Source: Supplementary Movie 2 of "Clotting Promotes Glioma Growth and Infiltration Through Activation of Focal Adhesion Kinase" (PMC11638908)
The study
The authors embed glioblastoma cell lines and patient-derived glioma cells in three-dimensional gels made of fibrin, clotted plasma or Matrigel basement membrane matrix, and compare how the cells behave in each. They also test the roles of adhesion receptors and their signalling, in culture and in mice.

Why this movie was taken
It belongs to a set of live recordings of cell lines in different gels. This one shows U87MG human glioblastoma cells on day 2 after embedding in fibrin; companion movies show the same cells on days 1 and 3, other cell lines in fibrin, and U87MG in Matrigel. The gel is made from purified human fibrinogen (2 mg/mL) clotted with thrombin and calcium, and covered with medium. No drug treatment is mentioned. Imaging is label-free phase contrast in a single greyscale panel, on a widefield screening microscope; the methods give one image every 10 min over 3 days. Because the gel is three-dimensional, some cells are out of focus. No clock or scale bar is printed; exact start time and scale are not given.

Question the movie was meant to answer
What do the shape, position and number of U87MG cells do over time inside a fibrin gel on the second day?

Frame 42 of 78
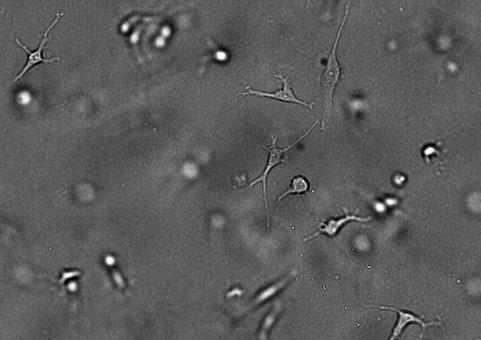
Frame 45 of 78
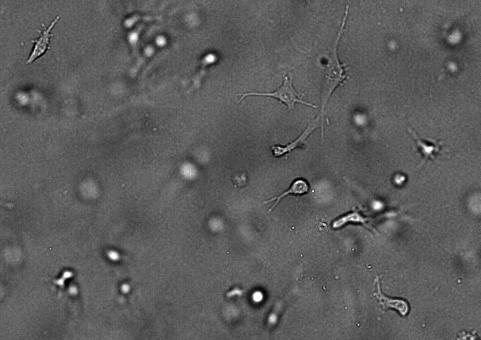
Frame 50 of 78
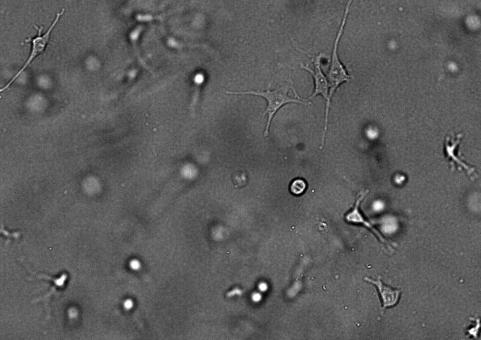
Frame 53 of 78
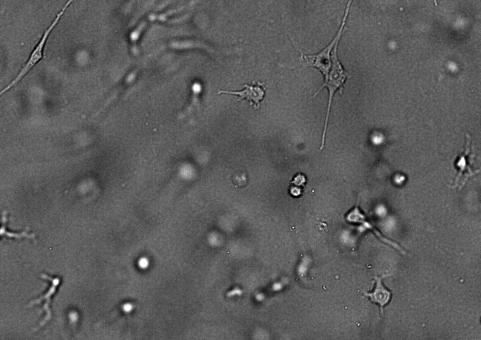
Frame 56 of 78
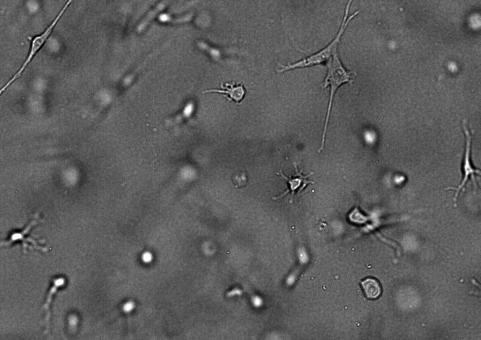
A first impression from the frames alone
A daughter appears to travel several body widths while staying round. Seen: after division one daughter remains a compact bright body yet shifts steadily in one direction over about 20 frames, by roughly three to four of its own widths, with no clear long process in most images. Its sister stays almost in place and is later the likely source of the blurred arc near the bottom (58-60). The notes describe movement by process extension and rear release, so this is a different mode. Established: cancer cells can switch to rounded, amoeboid migration in 3D matrices. Inference: the cell may move by blebbing or confinement-based propulsion, or be pulled by matrix. The cell is slightly out of focus, so thin processes could be missed.

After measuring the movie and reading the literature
Round glioma cell still puts out thin arms
One glioblastoma daughter cell that seems to cross fibrin as a featureless ball shows short, faint arms in 9 of 22 images, so this movie does not show a separate rounded way of moving, although it cannot exclude a brief one.

The reader saw one daughter cell cross the fibrin gel as a ball and asked whether it had switched from pulling with arms to a rounded, amoeboid style. First the limits: a z-stack, a membrane label and inhibitors would settle this and cannot be had from the movie. The one available test, whether arm direction predicts travel, is negative over the whole track: 6 of 22 frames agree within 45 degrees, where chance gives 5.5.

The travel is real. The upper daughter of the division at frame 37 moves 53 px net along an 83.5 px path in frames 42-63, about 3.3 diameters of its dark ring, with core aspect ratio 1.05-1.38. Image drift is at most 0.3 px and inert marks stay put to under 1 px.

It is neither steady nor bare. The cell hovers, runs right and down at 47-51, then turns upward. Contrast-stretched crops show a process in 9 of 22 frames, unclear in 3, none seen in 10; this reading was not blind. The two largest steps follow processes pointing the same way at 46 and 48. Two of the next largest do not: the body jumps at 56 to 57 and 61 to 62 without a clear arm beforehand, and the loop at 57 is followed by almost no movement. The sister moves 26 px with clear processes before it stalls.

Two comparison cells fit a focus effect, one each. In this movie another daughter shows a process, becomes a round disc for a few frames, then shows processes again. In Matrigel one round cell shifts about 17 px in 50 frames with no arm visible until about frame 60, then 57 px in 18 frames with arms. Of 7 automatic round-traveller hits in six movies, I inspected 4; one was unusable and the other 3 show processes. Three remain unchecked.

What is seen, then: a compact, defocused cell that moves and repeatedly makes thin processes. What is untested: that the processes pull it, and that they are merely hidden in the empty frames. Ordinary process-bearing migration is the best reading, about 75%; a short rounded phase, mainly 51-63, stays possible at about 18%.

The source paper describes outgrowth and retraction of extensions and plots pooled speed and distance. Glioblastoma cells with rounded bodies and short processes moving deep in Matrigel are already published (PMC3338483). What is left is one further example, in fibrin, after a division.

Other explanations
1. True rounded (amoeboid or bleb-driven) migration in part of the track, mainly 51-63. For: core aspect ratio 1.05-1.17, 44 px path, 38 px net, 10 of 13 frames with no process seen, 2 of the 4 largest steps in it. Against: process remnant at 51, knob at 52, loop at 57, processes before and after, no bleb resolved. About 18%.
2. Passive pull by the gel or the sister. For: fibrin transmits force; daughters start in contact. Against: inert marks stay put to under 1 px and the sister stalls while this cell moves; the nearest mark is about 60-100 px away, so local strain is not excluded. About 5%.
3. Identity swap, drift or splice. Against: drift at most 0.3 px, no splice-like jump, continuous object in every frame. About 2%.

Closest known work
Nearest: PMC3338483 (opened in passages). OSU-2 glioblastoma cells deep in Matrigel move with mostly rounded or ellipsoid bodies and continuous short process extension and retraction; some seem amoeboid, not consistently. Same: rounded glioblastoma body that moves with short processes. Differs: Matrigel not fibrin, another cell line, not followed from a division. Left as new: only that one U87MG daughter in fibrin does this after division, which is a minor instance.
PMC11638908 (source, opened): same cells and gel; extension/retraction and motility reported, not this cell or its compact look.
PMC3972233 (opened): U87 on fibronectin lines, protrusion-retraction with actomyosin-driven movement; one-dimensional, elongated cells.
PMC4872764, PMC7887597 (not opened): division axis and elongation in 3D collagen, from abstracts only.
PMC11469292 (not opened): fibrin stiffness and breast cancer cells.

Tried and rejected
Process angle against three-step displacement: 6 of 22 frames within 45 deg, chance level, so no process-leads-body claim is made for the track. Ring-intensity detector: misses 49-52 and 57, contaminated at 42, not used to claim absence. Round-traveller count across movies: identity swaps, upper bounds only, 3 of 7 hits uninspected. Movie 6 frames 1-10: debris and cell shift together, so they were excluded as drift. Frame 37 shows three bright spots, two from 38; not pursued. My first report said about 16 and 60 px for the Movie 6 cell; the coordinates give 17 and 57.

